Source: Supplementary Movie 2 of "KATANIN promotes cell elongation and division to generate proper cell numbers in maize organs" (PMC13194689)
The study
Maize has two genes for KATANIN p60, Dcd3a and Dcd3b. The authors compare double mutants (dcd3a-2 dcd3b-1) with wild-type-like siblings and examine growth, microtubules and cell division in leaves and roots.

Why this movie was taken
It is one of a set following symmetrically dividing leaf cells that start with different forms of the preprophase band (PPB), a microtubule band that forms before mitosis at the future division site. This cell was chosen for an uneven PPB, meaning microtubule accumulation is not consistent across the band. The text cites it for the double mutant; the movie's own legend does not give the genotype. Live tissue from near the base of a young leaf of a 4-week-old plant. Green: microtubules (CFP-TUBULIN). Magenta: TAN1-YFP, whose signal at the cell cortex is used as a proxy for the former PPB location. Single panel. The printed clock (h:min:s) runs from 00:00:00 to 02:50:00; the methods give 10-min imaging intervals, but this file has only 10 frames, so the spacing between them is uncertain. Scale bar 5 µm.

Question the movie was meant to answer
How does a cell with an uneven PPB divide, and how is its division plane positioned?

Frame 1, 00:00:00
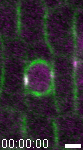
This dividing maize leaf cell is in prophase, with its future division plane already marked at the cortex. Before mitosis, plant cells normally gather cortical microtubules into a preprophase band (PPB) around the nucleus. The band disassembles as the spindle forms, but proteins such as TAN1 stay at the site, and the phragmoplast later builds the new wall outward toward it. KATANIN severs microtubules, and in other plants its loss impairs their sorting into ordered arrays, including PPBs. The movie asks whether an uneven band still leaves usable positional information; the legend does not state this cell's genotype.

CFP-TUBULIN encases the nucleus and is excluded from its interior, so the nuclear envelope is probably still intact. Microtubules are densest over the two nuclear faces toward the cell ends, consistent with a bipolar prophase spindle forming along the cell's long axis. An optical section cuts the PPB where it meets the two side walls. There, TAN1-YFP and tubulin overlap in a strong, compact patch on one side and a much weaker one opposite, which fits the uneven band, though a tilted band or focal plane could exaggerate the difference. The two patches also lie at slightly different heights along the cell, so the marked plane is mildly oblique. A separate TAN1 patch on the next side wall probably marks a neighbour's division site.

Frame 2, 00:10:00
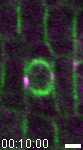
The cell is dismantling its PPB while keeping the cortical mark, the handover that normally comes at the end of prophase. At the strong side, the tubulin that stood out ten minutes ago has fallen nearly to the level of the surrounding perinuclear shell, yet TAN1-YFP there is, if anything, brighter. The opposite side also loses its band tubulin and keeps its weaker TAN1. TAN1 retention therefore no longer depends on a dense band, yet the unevenness persists, at the same slightly offset heights.

Microtubules now form thicker caps over the two nuclear faces toward the cell ends, especially the lower one, as the bipolar prophase spindle builds. Tubulin freed from the band may feed this growth, though the movie cannot trace it. The diffuse TAN1-YFP inside the nucleus has largely gone, and a faint TAN1 rim now lies over the perinuclear microtubules, clearest on the upper cap. TAN1 binds microtubules (PMC11234383), so released nuclear protein may be collecting there. Faint tubulin signal has entered the nuclear region, so the envelope is probably starting to break down. No organized spindle spans the interior yet, and a focus shift could contribute.

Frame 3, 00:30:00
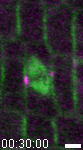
The cell has entered mitosis proper: its nuclear envelope has broken down and a bipolar spindle has replaced the perinuclear shell. CFP-TUBULIN now fills the space it was excluded from twenty minutes ago, in two broad masses that narrow toward opposite ends. The dimmer zone between them is probably where unlabelled chromosomes gather and displace microtubules, suggesting prometaphase or metaphase; no clear separation into two chromosome sets can be inferred.

The spindle leans away from the cell's long axis, with its poles shifted toward opposite side walls. Its axis is roughly perpendicular to the oblique line joining the two TAN1-YFP patches, so spindle and marked plane are broadly aligned. The PPB may have helped set this orientation, but cell geometry could contribute, and one optical section cannot separate them.

TAN1 stays at both sites, still strong on one side and weak opposite, although dense band microtubules are gone. The uneven mark has therefore outlasted PPB disassembly.

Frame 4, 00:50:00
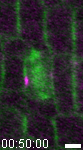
The cell has probably passed through anaphase: the spindle has lengthened and its single central gap has given way to a different layout. CFP-TUBULIN now forms two bright foci toward the cell ends and a broad mass between them, with a dimmer zone between each focus and that mass. The likely reading is that the unlabelled chromosomes have moved apart into those dim zones, about 9 µm from each other, leaving polar microtubules outside and interzone microtubules between. The whole array spans about 16 µm, against 12 to 13 µm twenty minutes ago, which fits sliding and growth of overlapping microtubules pushing the poles apart.

The interzone normally supplies microtubules for the phragmoplast, but no compact phragmoplast is evident yet. It lies between the two TAN1-YFP sites, and the division axis still leans by about 12 degrees, now close to perpendicular to the marked plane.

TAN1 remains strong on one side while the opposite patch has faded by roughly a third, though it is still detectable. Bleaching alone would not readily explain such one-sided fading; local loss or a focus shift could. Beside the spindle, a short tubulin streak lies along the side wall just above the strong site, probably cortical microtubules of this cell or its neighbour.

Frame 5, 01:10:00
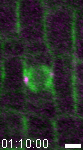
The cell is now in cytokinesis, and its phragmoplast has already expanded almost to both side walls. The polar foci and diffuse interzone have given way to two dense CFP-TUBULIN masses flanking a depleted centre, the pattern expected when an optical section cuts a ring-shaped phragmoplast. Normally, microtubules are lost behind the advancing edge where the cell plate has been laid down and new ones form at the rim, so a young plate probably spans the centre, though it is unlabelled here. This supports the anaphase reading of the last note.

Each mass seems dimmest near the height of its neighbouring TAN1-YFP site, the likely midzone between the two phragmoplast halves. The implied plane is slightly oblique, like the marked one. Both edges have come close to their sites even though TAN1 is still much stronger on one side, so guidance appears to tolerate this unevenness. The weak patch is clearer again, so its earlier fading was not permanent loss; focus or renewed accumulation could explain it. Attachment is not yet demonstrated.

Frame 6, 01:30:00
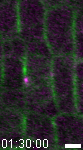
The cell has cleared its phragmoplast from this section, which suggests the new wall has reached or nearly reached both side walls here. The two dense CFP-TUBULIN masses seen twenty minutes ago are gone, leaving only faint, diffuse signal inside. Phragmoplast microtubules normally depolymerise once the cell plate meets the parental membrane, and both edges were already close to their TAN1-YFP sites. Still, the plate is unlabelled, so fusion is inferred, and the ring may still be finishing above or below this plane.

TAN1 outlasts these microtubules: it remains compact at the strong site and faint opposite, at the same offset heights. Its retention therefore does not require a dense phragmoplast beside it. The likely new wall is mildly oblique, matching the mark, despite the persistent unevenness.

The tubulin streak along the side wall about 3 µm above the strong TAN1 site is now plain. It lies where a dimmer streak already flanked the spindle forty minutes ago, so it predates the phragmoplast and is not a remnant of it. Cortical microtubules, of the upper daughter or of the neighbour, are the likely source; its brightening could be bundling, growth or a focus shift.

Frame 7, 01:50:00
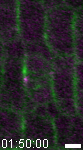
The cell appears to be settling into its post-cytokinesis state. No dense phragmoplast has returned to this section, so the clearance seen twenty minutes ago was lasting, which strengthens the case that the new wall is complete here, though the wall itself remains unlabelled.

TAN1-YFP at the strong site is dimmer and less compact, while the opposite site stays faint; their offset heights are unchanged. In other work, TAN1 leaves the division site after cytokinesis, so this may be the start of its removal, but bleaching or a focus shift could also dim it.

A faint CFP-TUBULIN patch now stands out about 3 µm below the marked plane, within the presumed lower daughter. It may be microtubules around the re-formed nucleus, or a phragmoplast remnant outside the main section. The tubulin streak above the strong site persists, which favours cortical microtubules over a transient remnant; which cell owns them is still unclear.

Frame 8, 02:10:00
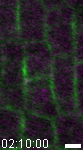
The two daughters are probably lining their new shared wall with cortical microtubules. A thin, faint CFP-TUBULIN line now crosses the cell from the strong TAN1-YFP site to near the weak one, with a similar slight tilt. It resembles the lines along existing end walls rather than the dense phragmoplast, so it gives the most direct evidence yet that a continuous plate follows the marked plane. Those end walls also look clearer, so a focus shift may have helped reveal it, and a late phragmoplast remnant remains possible.

TAN1-YFP at the strong site has dimmed again and the weak site is barely above background, which supports removal after cytokinesis, though bleaching could add to it. Diffuse TAN1-YFP in the lower daughter is slightly more distinct, perhaps because its re-formed nucleus is taking up the protein, as before mitosis. The tubulin patch once seen below the plane is gone, so it was transient or out of section.

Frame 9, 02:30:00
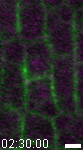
Both daughters now appear to have re-formed interphase nuclei on either side of a wall that is gaining microtubules. Diffuse TAN1-YFP has become distinct in the upper daughter as well as the lower, each patch about 4 to 5 µm from the new wall. This matches its nuclear-like signal before mitosis and strengthens that reading of the lower patch, although no nuclear marker is present and the upper nucleus may simply have come into focus.

The CFP-TUBULIN line between the daughters is brighter and more continuous, so it is more likely cortical microtubules along a completed wall than a fading phragmoplast remnant. It still runs from the strong TAN1 site to near the weak one, roughly midway between the old end walls. The uneven mark has thus accompanied a nearly equal, slightly oblique division on the marked plane.

Faint TAN1 persists at both sites, so its removal is incomplete.

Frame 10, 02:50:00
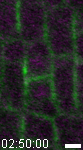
The daughters now line their whole shared wall with microtubules, so the division looks complete in this section. The CFP-TUBULIN line has filled in at its weak-side end and meets both side walls, although that end is still the dimmest part. Overall it has become brighter than the lines along the older end walls. A phragmoplast remnant would be expected to fade rather than strengthen this long after the dense arrays cleared, so cortical microtubules, accumulating preferentially along the young wall, are the better reading, though the wall itself is unlabelled.

TAN1-YFP remains as a faint trace at the strong site and is no longer distinct at the weak one, consistent with gradual removal, with bleaching a possible contributor. Its diffuse patches persist in both daughters, supporting re-formed nuclei.

The line joins each side wall within about 1 µm of its original TAN1 site, keeping the slight tilt. In this cell, then, an uneven PPB still gave a usable mark, and plane placement followed the mark's position rather than its strength. One section of one cell cannot show how reliable this is, or what KATANIN contributes.

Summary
Plant cells mark their future division plane with a preprophase band (PPB); proteins such as TAN1 normally retain this mark, and the phragmoplast builds a wall toward it. At 00:00:00 CFP-TUBULIN surrounded the prophase nucleus, and the PPB and TAN1-YFP were strong at one side wall and weak at the other. By 00:10:00 band microtubules were disassembling while cortical TAN1 stayed and nuclear TAN1 dispersed, partly onto perinuclear microtubules. A tilted spindle, 12 to 13 µm long, filled the nuclear region at 00:30:00 and reached about 16 µm at 00:50:00, probably in late anaphase. By 01:10:00 a phragmoplast, probably ring-shaped, had nearly reached both side walls; by 01:30:00 it had cleared, so the unlabelled plate had probably attached. Tubulin lined the new boundary faintly at 02:10:00 and fully by 02:50:00, most likely as cortical microtubules of the daughters. TAN1 dimmed at the cortex, while diffuse patches, probably nuclei, returned gradually in both daughters. The daughters were nearly equal in length (11 to 12 µm), separated by a slightly oblique boundary.

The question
This cell completed a single, nearly symmetric division on the plane its uneven PPB had marked. The offset TAN1-YFP sites, tilted 11 to 14 degrees, predict the tilt of the boundary at 02:10:00 to 02:50:00, which meets each side wall within about 1 µm of its site. The weak side was therefore not ignored: the position of the mark, not its strength, fits the outcome. Companion movies agree. A normal-PPB cell (Movie 1) has two similar TAN1 sites and loses its phragmoplast from both sides within about 20 minutes. A double-mutant cell with a one-sided PPB (Movie 3) clears it at the marked side but keeps it at the unmarked side for about an hour longer. The uneven cell resembles the former, with both sides clearing within one 20-minute interval, so even a weak mark may suffice. The same laboratory reports that incomplete bands do not misorient symmetric maize divisions, whereas in subsidiary-cell divisions weakly marked sides often do go astray (PMC13615675). The answer is clear for this cell in this section, but only partial overall. The wall and plate fusion are unlabelled and the rest of the ring is unseen. The legend does not state genotype, so KATANIN's contribution cannot be judged here.

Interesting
First, a tubulin streak lay on the side wall just above the strong TAN1 site, already beside the spindle at 00:50:00 and brighter from 01:30:00 to 02:50:00. It predates the phragmoplast, so it is not a remnant of it. It may be a persistent cortical bundle or a neighbour's microtubules; ownership is unknown. Three-dimensional imaging with mosaic labelling, across cells with even and uneven bands, would test this.

Second, the new boundary lacked a distinct tubulin line at 01:30:00 and 01:50:00, then gained one that filled in last at the weak side. In Movie 1 such a line appeared within about 10 minutes of the first frame without a phragmoplast, so the delay here may be longer than usual. There too it filled in from one side, the one whose phragmoplast cleared first, so one-sided filling need not reflect a weak mark. The delay is moderately certain, its cause a guess, since focus changed and each movie follows one cell. Faster z-stacks with plate and microtubule plus-end markers would help.

Third, diffuse TAN1-YFP filled the prophase nuclear region, fell by 00:10:00 as a faint perinuclear rim appeared, and returned in both daughters. TAN1 may enter interphase nuclei, possibly limiting its cortical pool. Movie 1 shows a similar loss and return, so this is not peculiar to an uneven band. The return is fairly clear, its nuclear identity probable, its function a guess. A nuclear marker and TAN1 with altered nuclear import would test this.

